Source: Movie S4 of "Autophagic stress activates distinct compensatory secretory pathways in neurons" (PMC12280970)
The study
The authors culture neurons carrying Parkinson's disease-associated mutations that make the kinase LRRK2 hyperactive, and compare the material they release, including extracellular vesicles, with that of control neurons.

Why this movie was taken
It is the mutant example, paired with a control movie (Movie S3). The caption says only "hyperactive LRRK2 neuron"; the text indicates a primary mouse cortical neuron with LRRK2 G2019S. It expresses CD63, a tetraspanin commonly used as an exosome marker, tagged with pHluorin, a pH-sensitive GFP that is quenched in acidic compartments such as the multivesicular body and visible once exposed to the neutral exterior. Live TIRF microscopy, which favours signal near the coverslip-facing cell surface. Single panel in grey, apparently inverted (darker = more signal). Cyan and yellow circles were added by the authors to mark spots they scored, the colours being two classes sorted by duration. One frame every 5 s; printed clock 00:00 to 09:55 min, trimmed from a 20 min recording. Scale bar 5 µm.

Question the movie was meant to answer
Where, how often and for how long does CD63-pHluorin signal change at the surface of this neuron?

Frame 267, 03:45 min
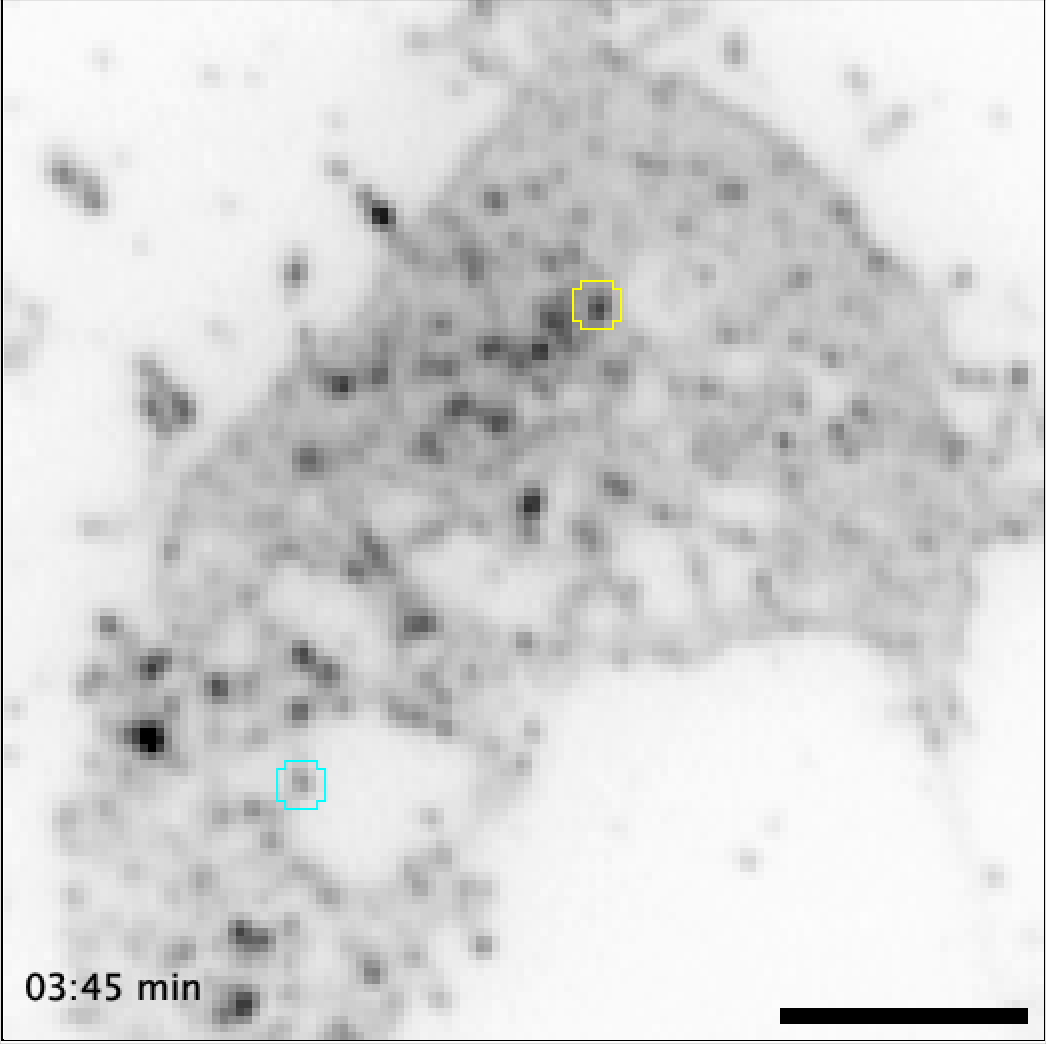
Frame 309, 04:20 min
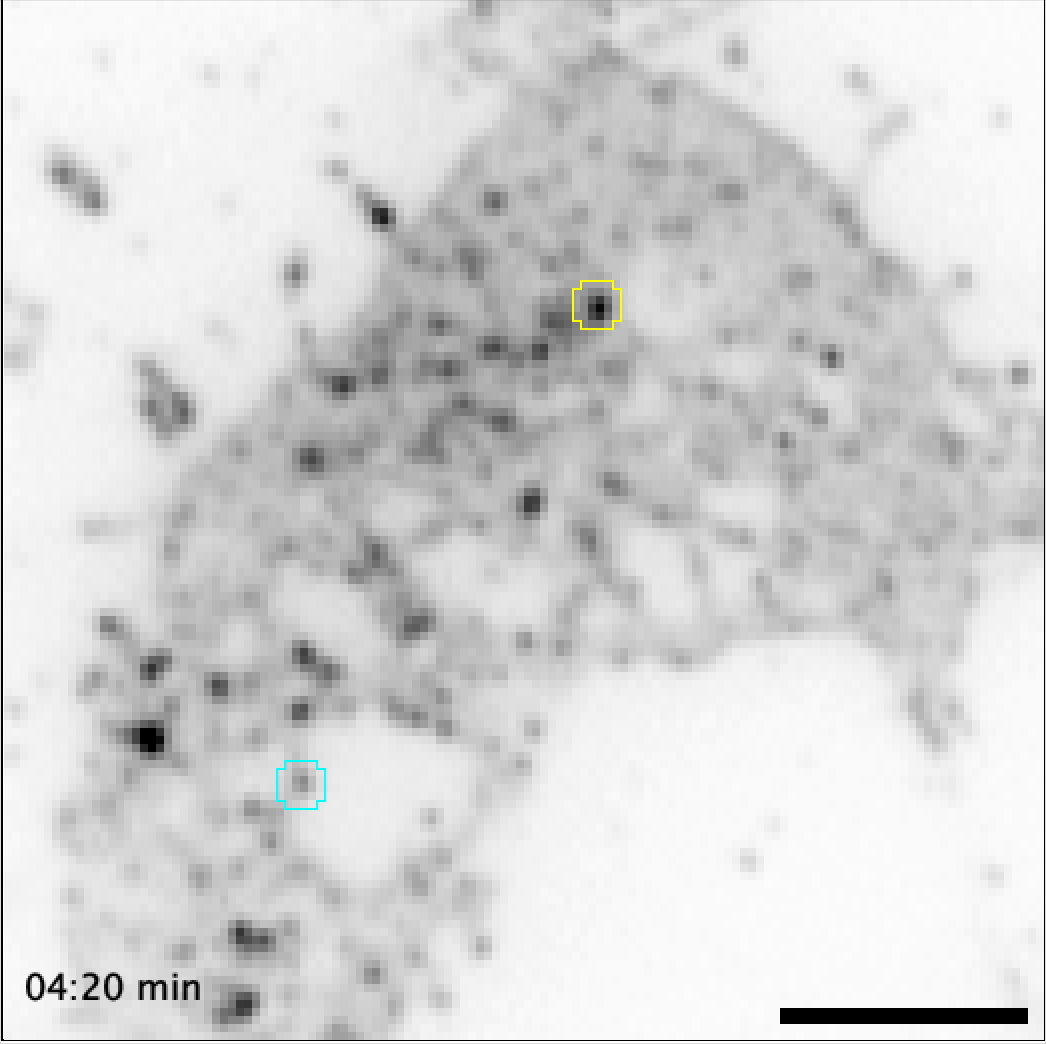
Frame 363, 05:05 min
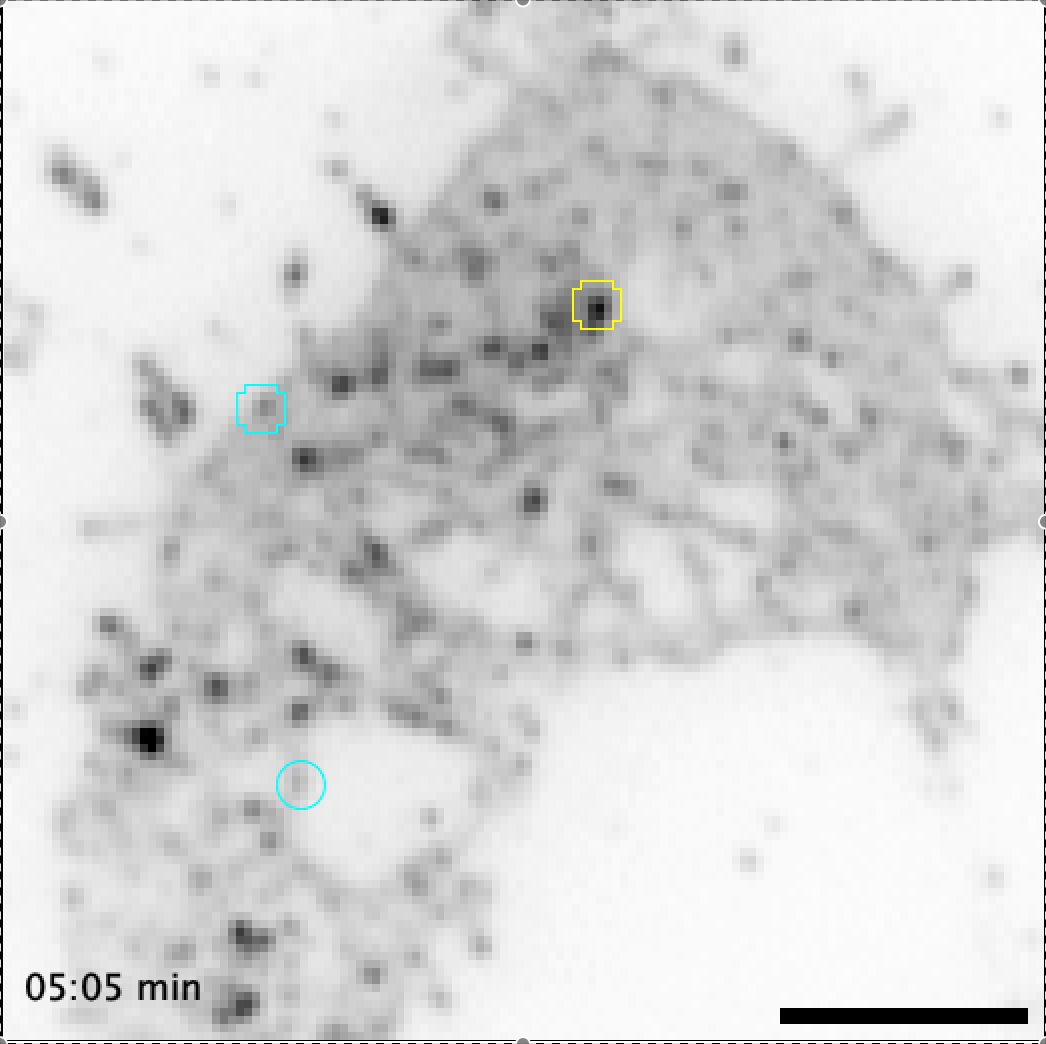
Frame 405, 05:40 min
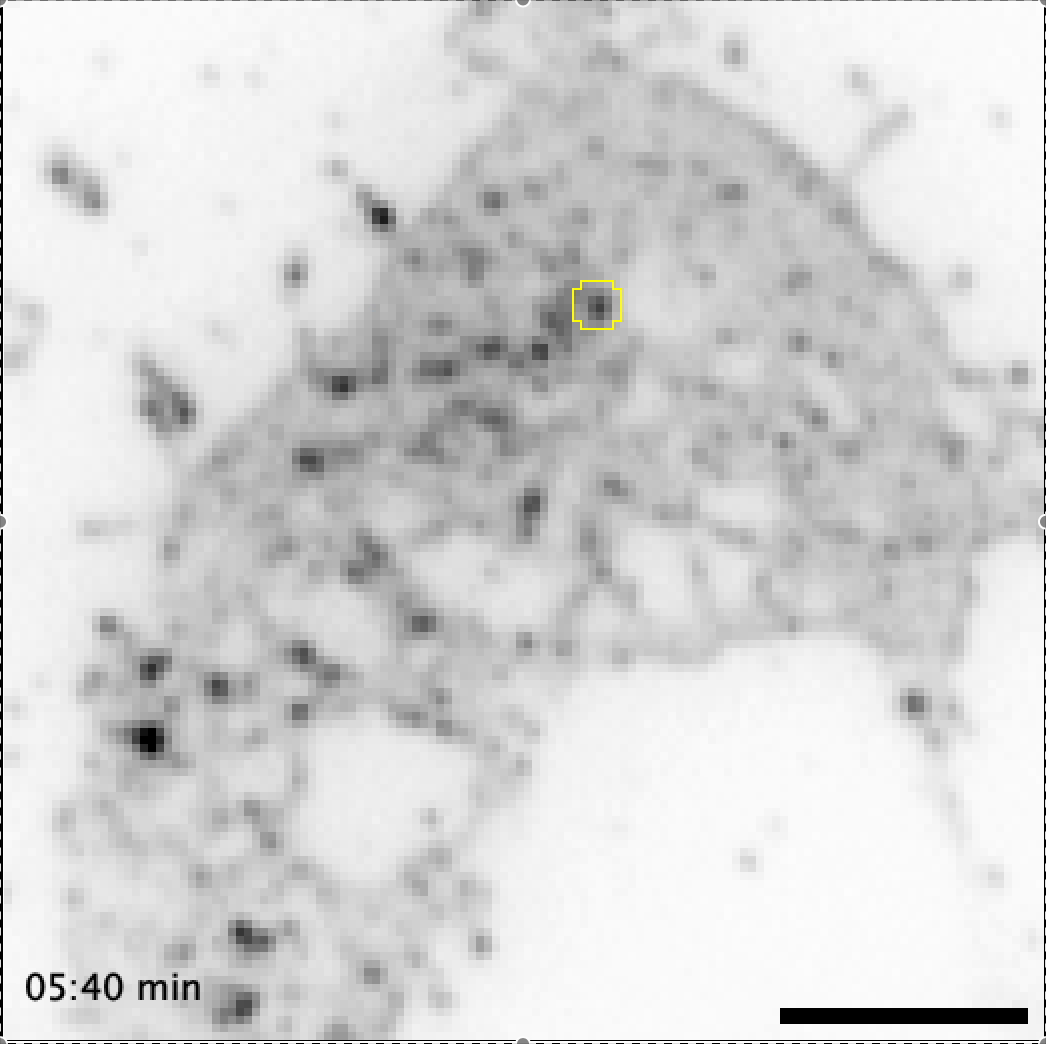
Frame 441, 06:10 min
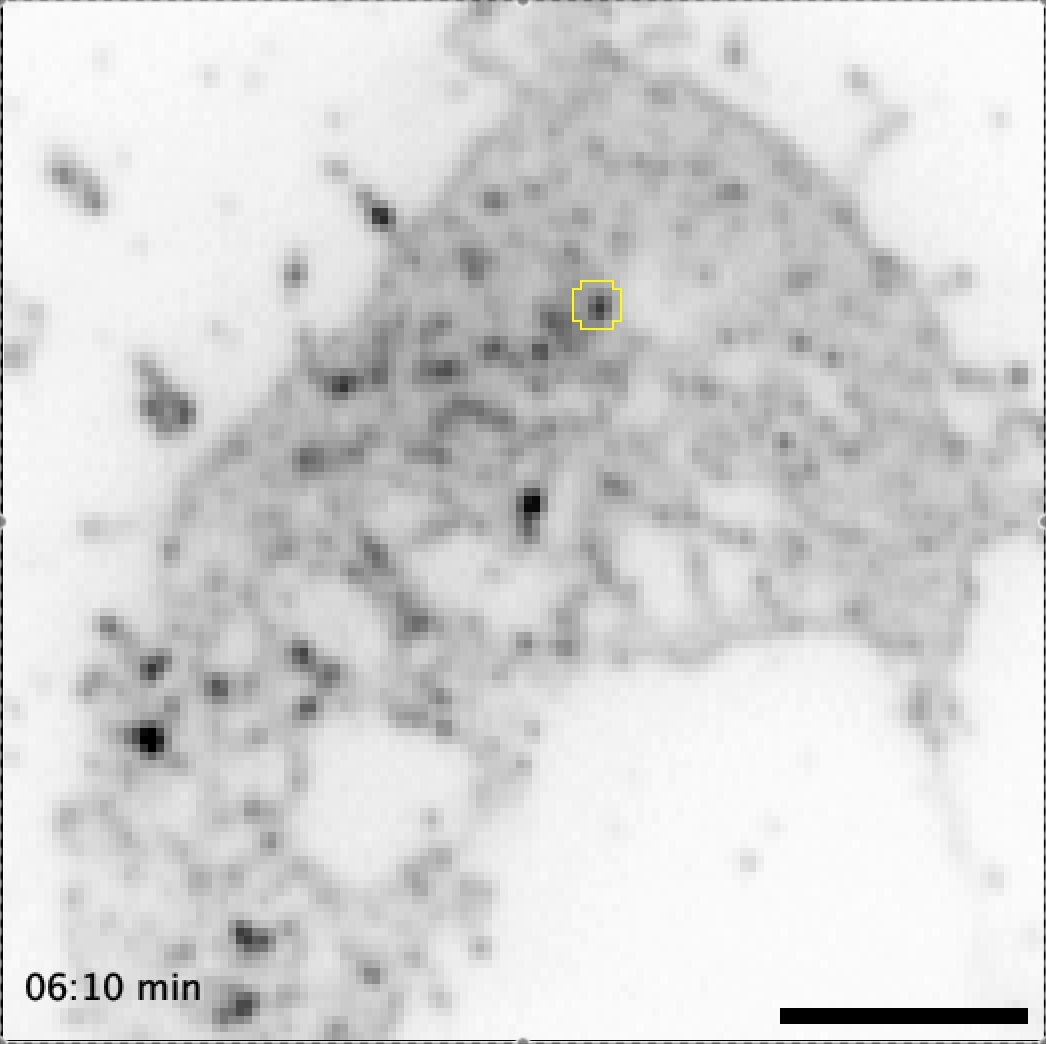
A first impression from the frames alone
The 'prolonged' event is a series of large reversible swings at a fixed site, not one continuous open state. Seen in the frames: CD63 appears at 03:40, strengthens abruptly at 04:20, nearly vanishes around 06:40 and again around 08:45, and is strong at 07:15 and 09:55. Nearby cluster puncta do not follow these swings, so a global focus shift is unlikely. Established: dispersal of CD63 into the membrane after fusion should be one-way. Inference: a flickering fusion pore with luminal pH cycling, a tethered neutral compartment bobbing in the evanescent field, or repeated fusions at one site. A duration class that includes such a trace may mix different processes, and hyperactive LRRK2 acting on endolysosomal Rabs could plausibly affect tethering or reacidification, though one cell cannot show it.

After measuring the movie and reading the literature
A "prolonged" CD63 spot dims and returns
One spot that the authors ringed as a single long-lasting CD63 event loses more than four fifths of its added light twice and brightens again each time, with the light returning about 0.2 µm away, so this one event (of four ringed as long, and the only one that could be judged) is not a steady light from one fixed point.

The tests that would name the cause are missing: no acid pulse, no pH-insensitive tag and no fast imaging exist for this movie. The claim is therefore about one event, out of four that the authors ringed as prolonged in the two CD63 movies. Of the others, two begin 80 s and 40 s before the end and stay up, and the control one is too weak to judge.

In that event the light is not steady. It steps up at 03:35-03:40, peaks near 04:30-04:55, drops within one 5 s frame at 06:35, recovers to about half, drops again at 08:40-08:50 and climbs to 09:55. In the two dips 11% and 17% of the added light remains, so they are close to, but not fully at, the starting level, and they last only two and three time points. Re-brightening is about ten times the scatter of other spots. Contrast falls only 6%, drift is under 0.4 pixel and the spot is not clipped. The trace does share a weak trend with its surroundings (correlation 0.64), so the first reader's statement that neighbours do not follow is too strong, but they move far less.

The site is not fixed. Added light in the second bright phase is centred 1.09 pixels, about 0.18 µm, from the first. A fixed source simulated on 108 real backgrounds never moved that far. Later phases drift back towards the first point, which weakens a simple story of separate vesicles.

Seen: dips, returns and shift. Untested: why. I favour more than one compartment or episode within 0.2 µm under one ring, at about even odds. A single compartment wandering in the evanescent field, or a pore that closes and re-opens while the vesicle moves, remain open.

Nothing here can be tied to LRRK2. A short-class spot in the control also goes dark and returns 0.4 µm away, while strongly swinging spots are more common in the mutant cell (8 of 81 against 1 of 37). One cell each cannot settle that.

The paper reports and counts persistent events and draws them as uninterrupted bars, one with a step; its duration plots stop near 150 s. I found no mention of dips or a rule for scoring them. The nearest work, in neurons with pHluorin receptors, already shows persistent events followed by a second event at the same location and explains it by pore re-opening. What remains new is one CD63 example with displaced return, useful mainly as a caution when scoring durations.

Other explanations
1. One compartment moving sideways and in depth in the evanescent field, about 25%. For: shift, graded levels, partial return of position, and other unscored standing spots in this cell also swing (8 of 81 spots have two or more swings of 30 levels or more). Against: steps within 5 s.
2. One vesicle whose pore closes, re-acidifies and re-opens, about 20%. For: published for pHluorin receptors in neurons (PMC4217495), and the remainder in the dips fits. Against: a single stationary vesicle does not explain the 0.18 µm shift unless it also moves; pH is not measured.
3. Focus, drift, bleaching, saturation or display, under 5%: excluded as the main cause by checks, although a weak common trend is in the trace.
4. An effect specific to hyperactive LRRK2: untested, one cell per genotype; in this pair the mutant has more swinging spots (8 of 81 against 1 of 37 with two or more swings), which two cells cannot attribute to genotype.

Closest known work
Nearest: PMC4217495 (opened). TIRF of pHluorin-tagged receptors in cultured neurons; 12-19% of persistent events are followed by another at the same location within 60-90 s, explained with bafilomycin and two colours by pore closing and re-opening. Same: a prolonged event followed by a repeat in nearly the same place. Different: recycling-endosome receptors rather than CD63, and no sub-pixel shift was found in the passages read. What is left as new: one CD63 example in which the light returns 0.18 µm away.
PMC439782 (opened): CD63-GFP stays in puncta after full lysosome release and is not delivered after partial release, so one-way dispersal of CD63 is not a safe premise.
PMC5839777 (opened): prolonged CD63-pHluorin fusion signals, no preferred sites; no repeats in passages read.
PMC7080514 (opened): CD63-pHluorin in hippocampal neurons; repeats not treated in passages read.
PMC10400899 (opened): review, kiss-and-run gives prolonged visibility.
PMC7190671 (opened): nothing matching in passages read.

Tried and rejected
Two-spot fit at fixed positions: amplitudes trade off at about 1.4 px separation, not used. Single-frame fits: too coarse. Unsubtracted centroid comparison replaced by the injection test. The search for the same behaviour in the other three yellow events gave no second case. My first report said the control argues against a mutant effect; the swing counts (8 of 81 against 1 of 37) do not support saying that, so the point is now left untested. Searches for CD63 re-opening and for LRRK2 with CD63-pHluorin returned no matching title or opening.

